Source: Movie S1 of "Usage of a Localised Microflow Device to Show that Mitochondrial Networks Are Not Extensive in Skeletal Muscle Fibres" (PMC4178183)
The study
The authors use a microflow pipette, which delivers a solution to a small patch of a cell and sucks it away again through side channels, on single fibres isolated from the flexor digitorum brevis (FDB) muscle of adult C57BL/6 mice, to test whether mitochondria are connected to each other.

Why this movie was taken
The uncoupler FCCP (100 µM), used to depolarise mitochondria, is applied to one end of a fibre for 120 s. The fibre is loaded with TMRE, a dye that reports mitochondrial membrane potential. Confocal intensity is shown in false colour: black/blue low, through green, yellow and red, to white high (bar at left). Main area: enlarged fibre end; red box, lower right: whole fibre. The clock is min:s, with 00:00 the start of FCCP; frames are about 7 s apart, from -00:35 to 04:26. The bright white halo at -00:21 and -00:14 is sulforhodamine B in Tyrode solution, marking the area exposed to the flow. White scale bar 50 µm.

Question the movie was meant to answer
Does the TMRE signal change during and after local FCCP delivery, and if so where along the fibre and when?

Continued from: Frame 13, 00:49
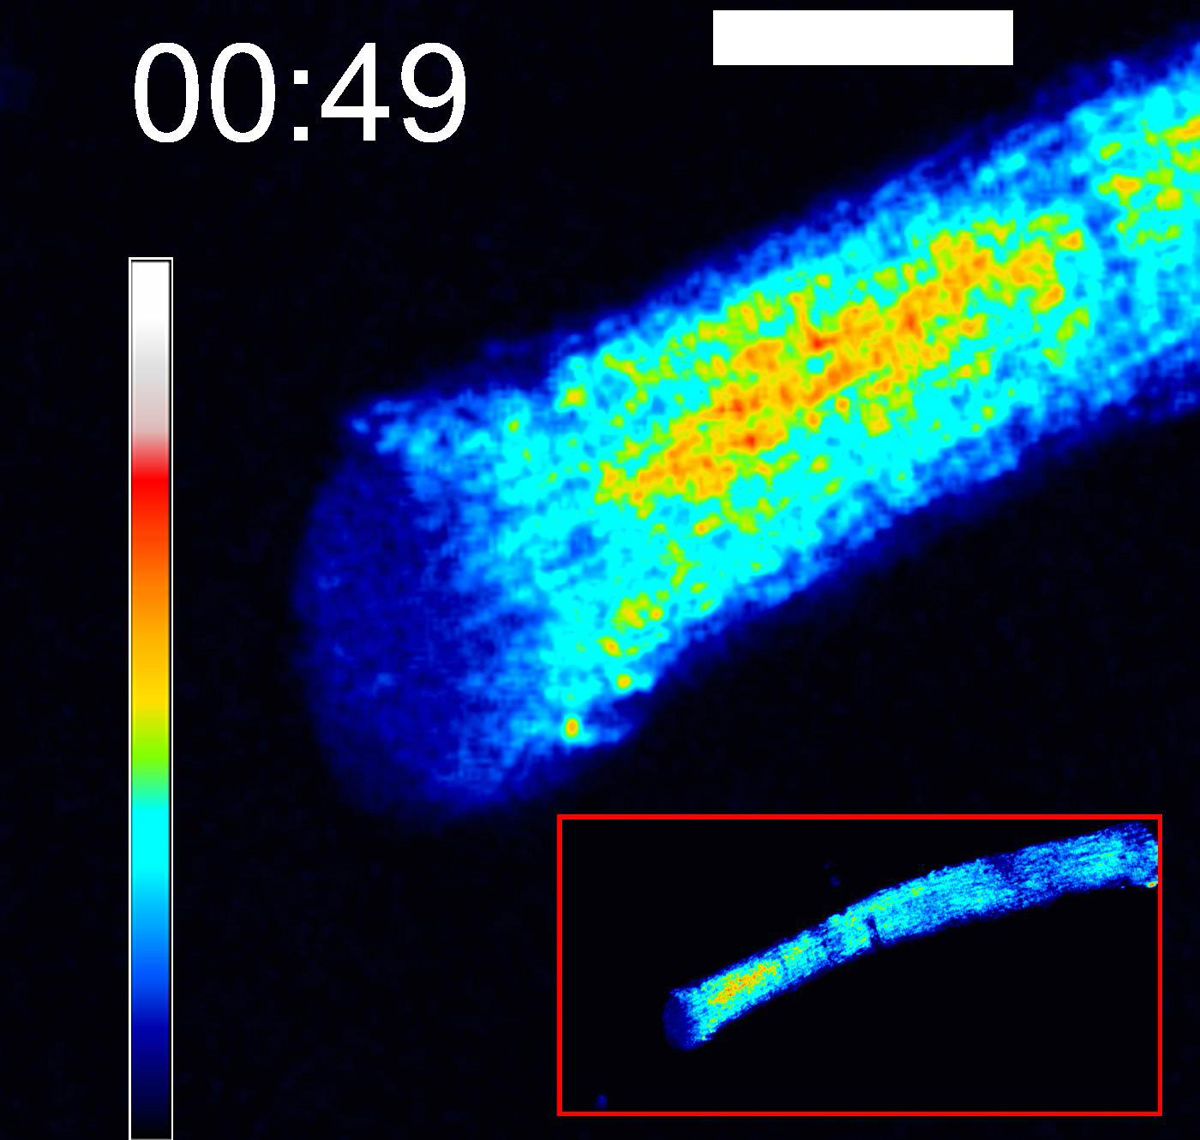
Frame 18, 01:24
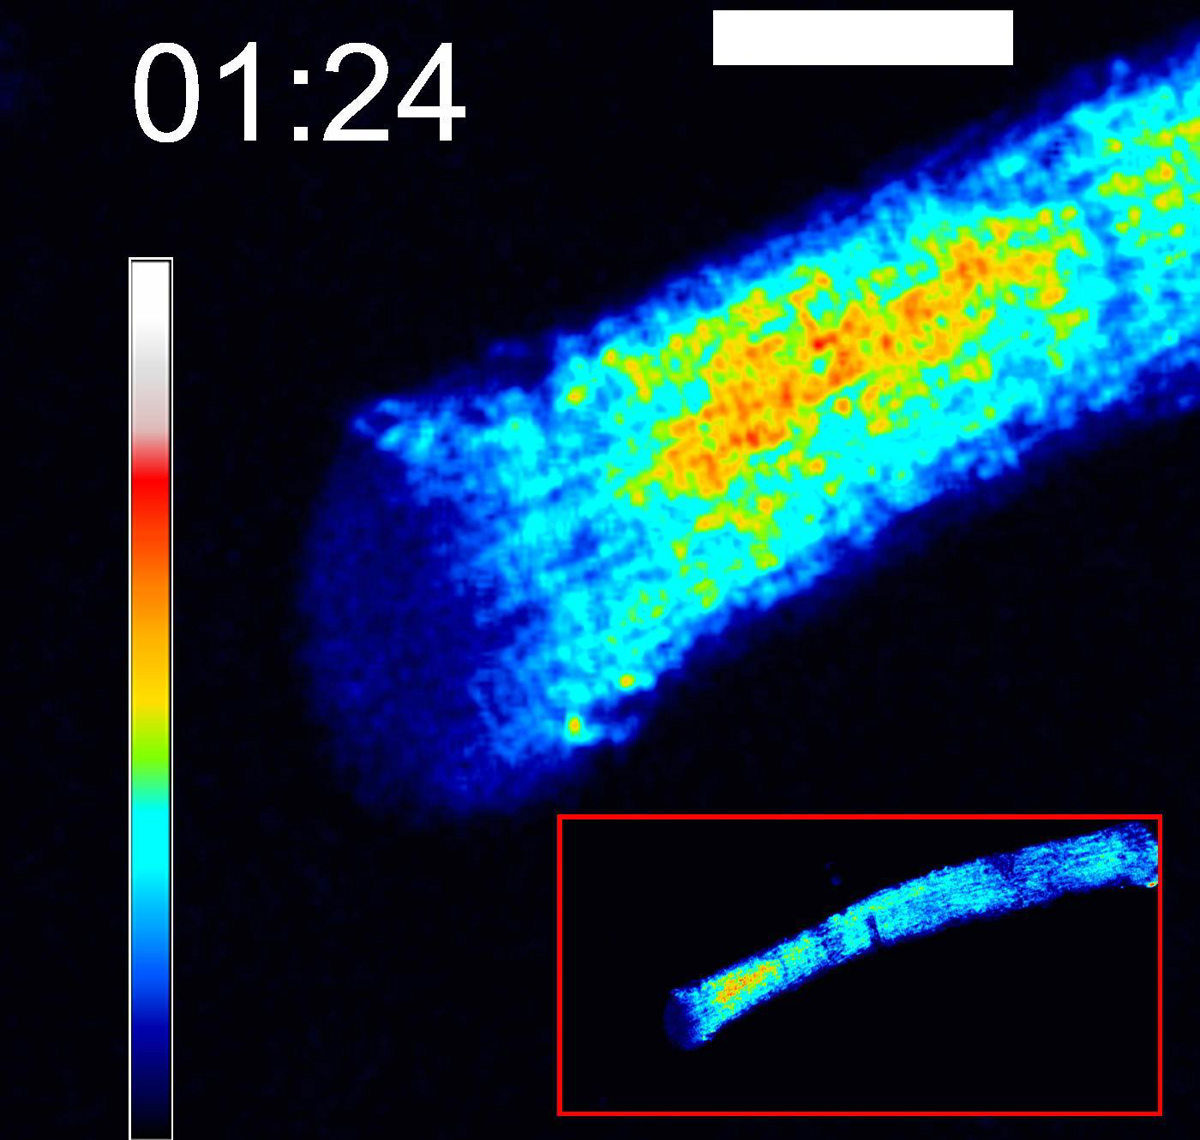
The treated end is approaching a balance, with FCCP still arriving but its depolarising effect now advancing slowly. The strongly depleted zone has gained perhaps 5 µm in 35 s, and the limit of partial loss has moved a similar distance, to about 52 µm, while the tip-facing edge of the bright core retreats by several µm, reversing its earlier extension. Inward FCCP diffusion is probably being offset by membrane binding and washout into the bath.

The border is now ragged, with lengthwise rows of TMRE-retaining mitochondria reaching into the depleted zone. Neighbouring rows apparently differ in FCCP exposure or resistance, as separate units could, although this pattern does not exclude short-range connections. Mitochondria at one corner of the tip still hold dye, perhaps because the stream reaches them less.

The tip's residual haze has faded further, consistent with freed dye leaving the cell or being taken up deeper in. The zone of raised TMRE has moved on into the core: mitochondria about 65-80 µm from the tip stand roughly 10% above their own baseline and those just behind about 7%, while the far fibre is unchanged, so the gain exceeds field-wide scatter. The far fibre remains energised and the end has not contracted, so depolarisation is still local.

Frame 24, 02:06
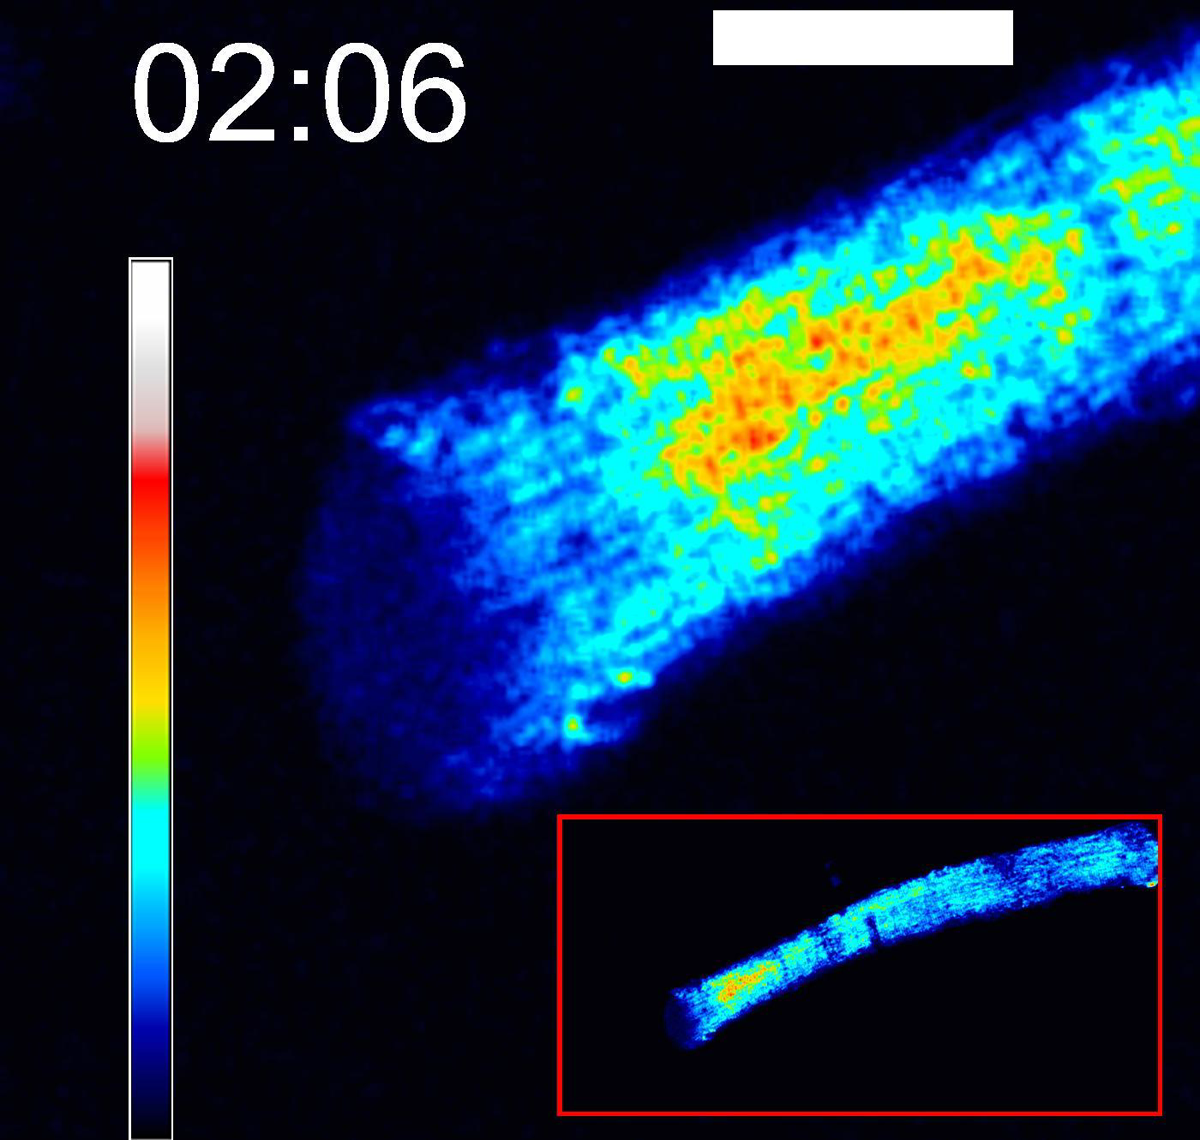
Depolarisation has deepened a little in the transition zone without its front moving far. Half-loss lies about 30 µm from the tip, but the mitochondria just behind it have lost more TMRE, and the limit of this partial loss has moved inward only about 3 µm, to some 55 µm. The core's fringe toward the tip has also thinned. This suggests that a low FCCP dose adds a modest proton leak there, which respiration only partly offsets; the blurred signal could equally average depolarised and intact mitochondria.

Beyond that limit the core has gained: at 80-90 µm it now stands about 10% above its baseline relative to the far fibre. The haze in the mitochondria-poor rim is back near its pre-drug level, as expected if freed dye has left the cell or been taken up by polarised mitochondria.

Retained lengthwise rows and the two marginal spots show that loss remains uneven. Core and far fibre dimmed together at 01:52 and largely recovered, so that was probably a field-wide intensity fluctuation.

Delivery nominally ended at 02:00, and six seconds later the tip shows no clear recovery. Two minutes of exposure have left the distant mitochondria energised, strengthening the case against a fibre-wide conducting network, though small connected clusters remain possible. The end still has not contracted.

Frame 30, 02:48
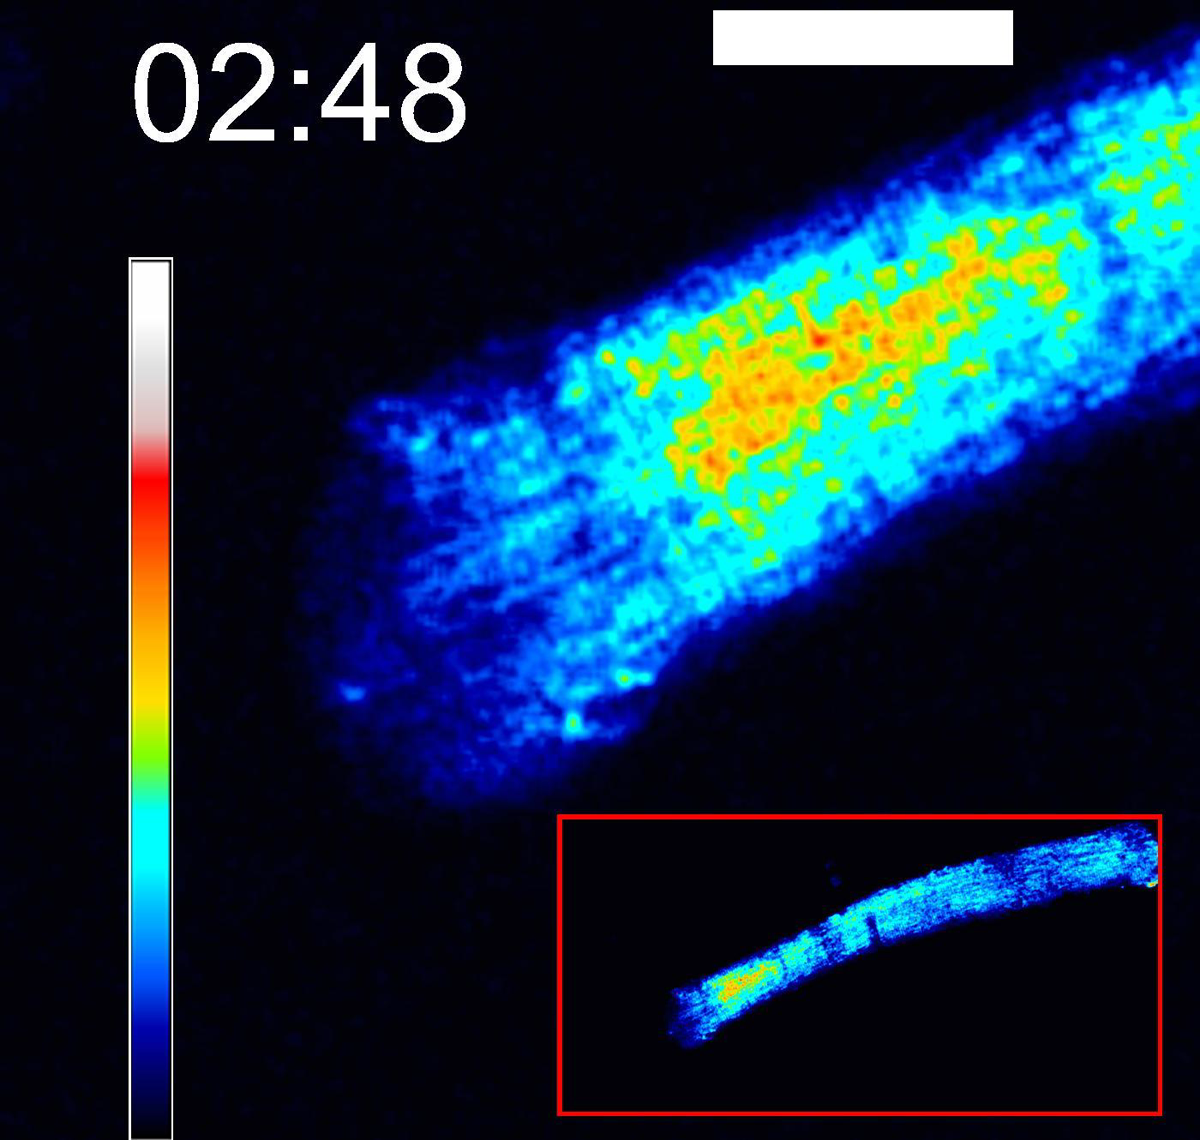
Mitochondria at the treated end are beginning to rebuild their potential now that FCCP delivery has stopped. A small spot at the tip, probably the one lost at 00:07, reappears faintly at 02:20 and persists. From about 02:34, lengthwise rows of TMRE-holding mitochondria extend roughly 10 µm or more into the depleted zone. As FCCP washes out, respiration can again outpace proton leak, so at least some inner membranes and respiratory chains survived. Over the same 30 s the haze in the mitochondria-poor rim falls below even its pre-drug level, so recovering mitochondria are probably drawing free dye back in, though some may simply leave the cell.

Recovery is partial and slower than the initial loss, probably limited by FCCP leaving membranes and by how much TMRE remains. The tip spot returns while mitochondria between it and the front are still depleted, which favours locally independent recovery over a continuous wave.

At the same time loss still spreads deeper in. Mitochondria about 50-65 µm from the tip drop by some 7% relative to the far fibre, and the limit of loss moves from about 55 to 61 µm. Residual FCCP may be diffusing inward as its concentration evens out, or dye may be redistributing toward the recovering end.

The dimming at 02:41 was field-wide and partly reversed. The far fibre remains energised.

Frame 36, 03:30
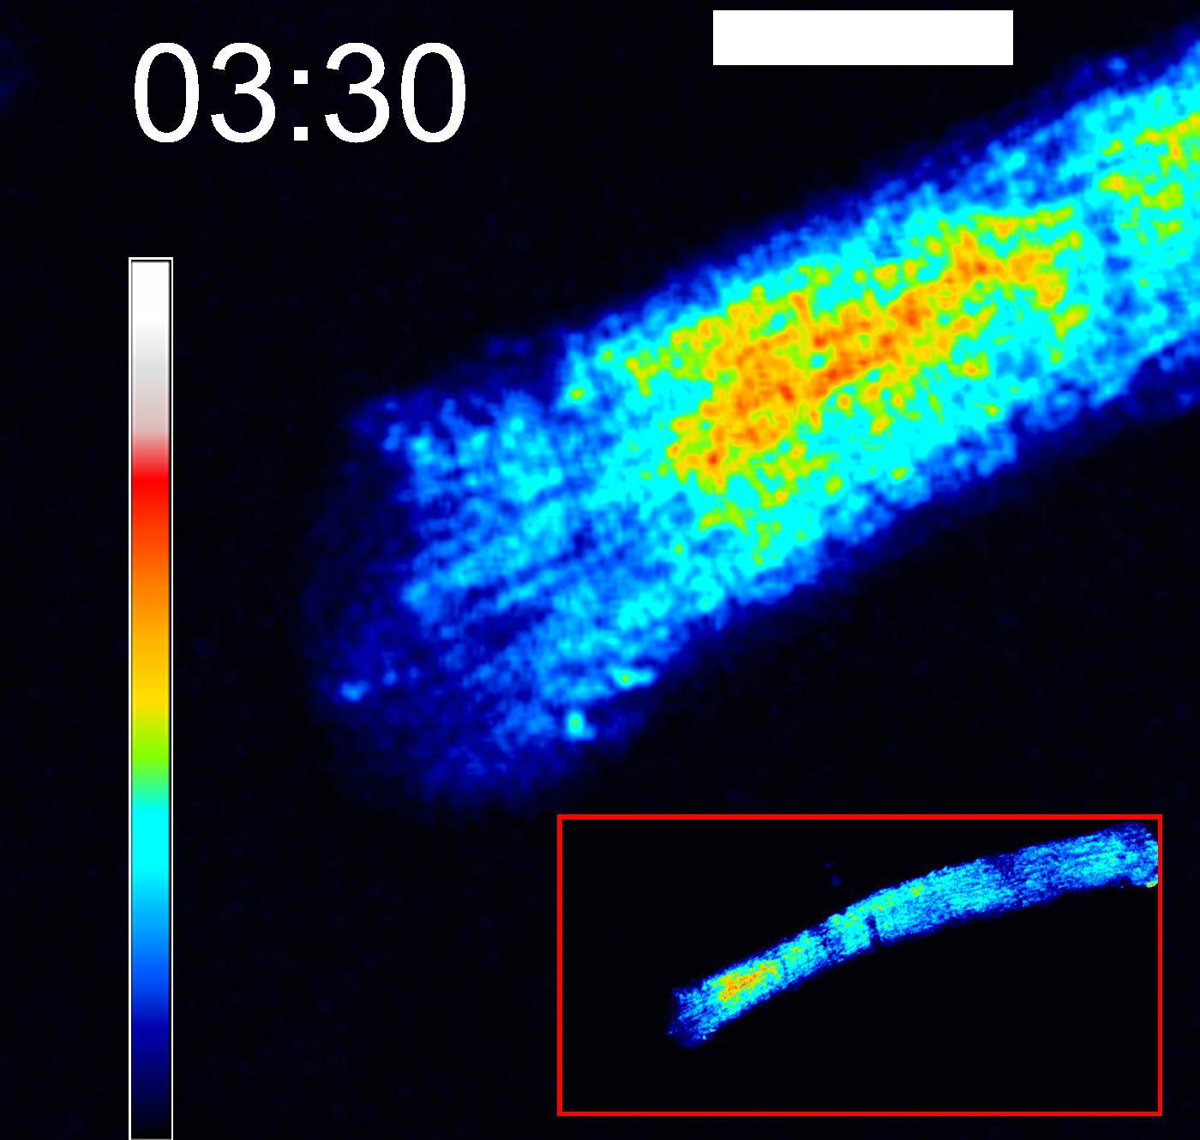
Mitochondria at the treated end keep rebuilding their potential where they sit rather than through an advancing front. The lengthwise rows that reappeared earlier brighten gradually through the 42 s, by roughly a tenth more than the far fibre, and stand out more clearly. They stop abruptly about 20 µm short of the outline, but the central row ended there before FCCP too, so its edge marks where its mitochondria lie, not a limit of recovery. As FCCP leaves the membranes, respiration there probably outpaces the remaining proton leak, drawing TMRE back into the matrix.

Recovery is still graded. About 30 µm in, TMRE is near 60% of its original level, around 20 µm about half, and in the outermost 10-15 µm, with the tip spot and its faint neighbours, less than half and no longer rising clearly. Those mitochondria received the highest dose, so they may retain more FCCP, have less dye left to take up, or be damaged; TMRE alone cannot tell these apart. Dark gaps between recovering rows show that repolarisation is as uneven as the loss was, favouring local units, although FCCP clearance could also vary.

Deeper in, mitochondria some 55-75 µm from the tip lose a further 5% or so relative to the far fibre, so residual FCCP or dye redistribution is still at work there. The core and far fibre read slightly higher together, a field-wide change. The end still has not contracted.

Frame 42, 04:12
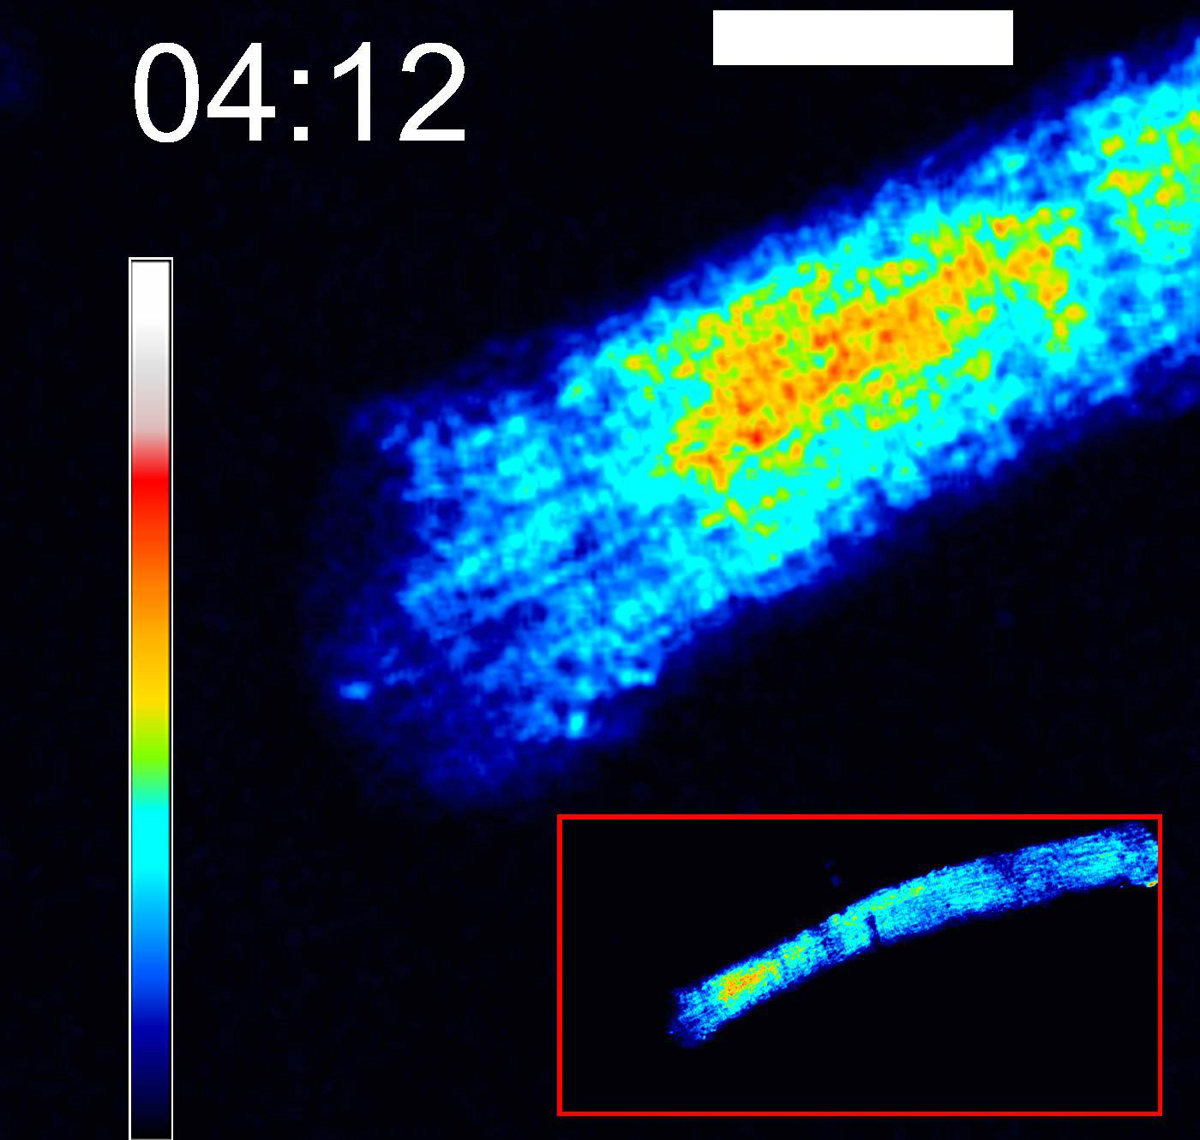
Mitochondria in the partly recovered zone continue to regain potential, now slowly and in place. The lengthwise rows hold somewhat more TMRE than at 03:30, and some of the dark gaps between them have narrowed. The core and far fibre read about the same at both times, so this small gain is probably local repolarisation as residual FCCP leaves, letting respiration outpace the remaining proton leak. A dip in the core, rows and far fibre at 03:37-03:44, largely reversed by 03:58, was field-wide and more likely a focus or detection change than a shared loss of potential.

The gain is confined to about 25-50 µm from the tip and the central rows. In the outermost 10-15 µm TMRE stays at less than half its original level, with no clear rise in the tip spot or its faint neighbours, so mitochondria there remain uncoupled, short of dye or damaged. Energised mitochondria behind have not visibly restored them, which fits limited electrical coupling, though persistent FCCP could also hold them down. The inward spread of partial loss has nearly stopped, its limit now about 65 µm from the tip. The far fibre stays energised and the end has not contracted.

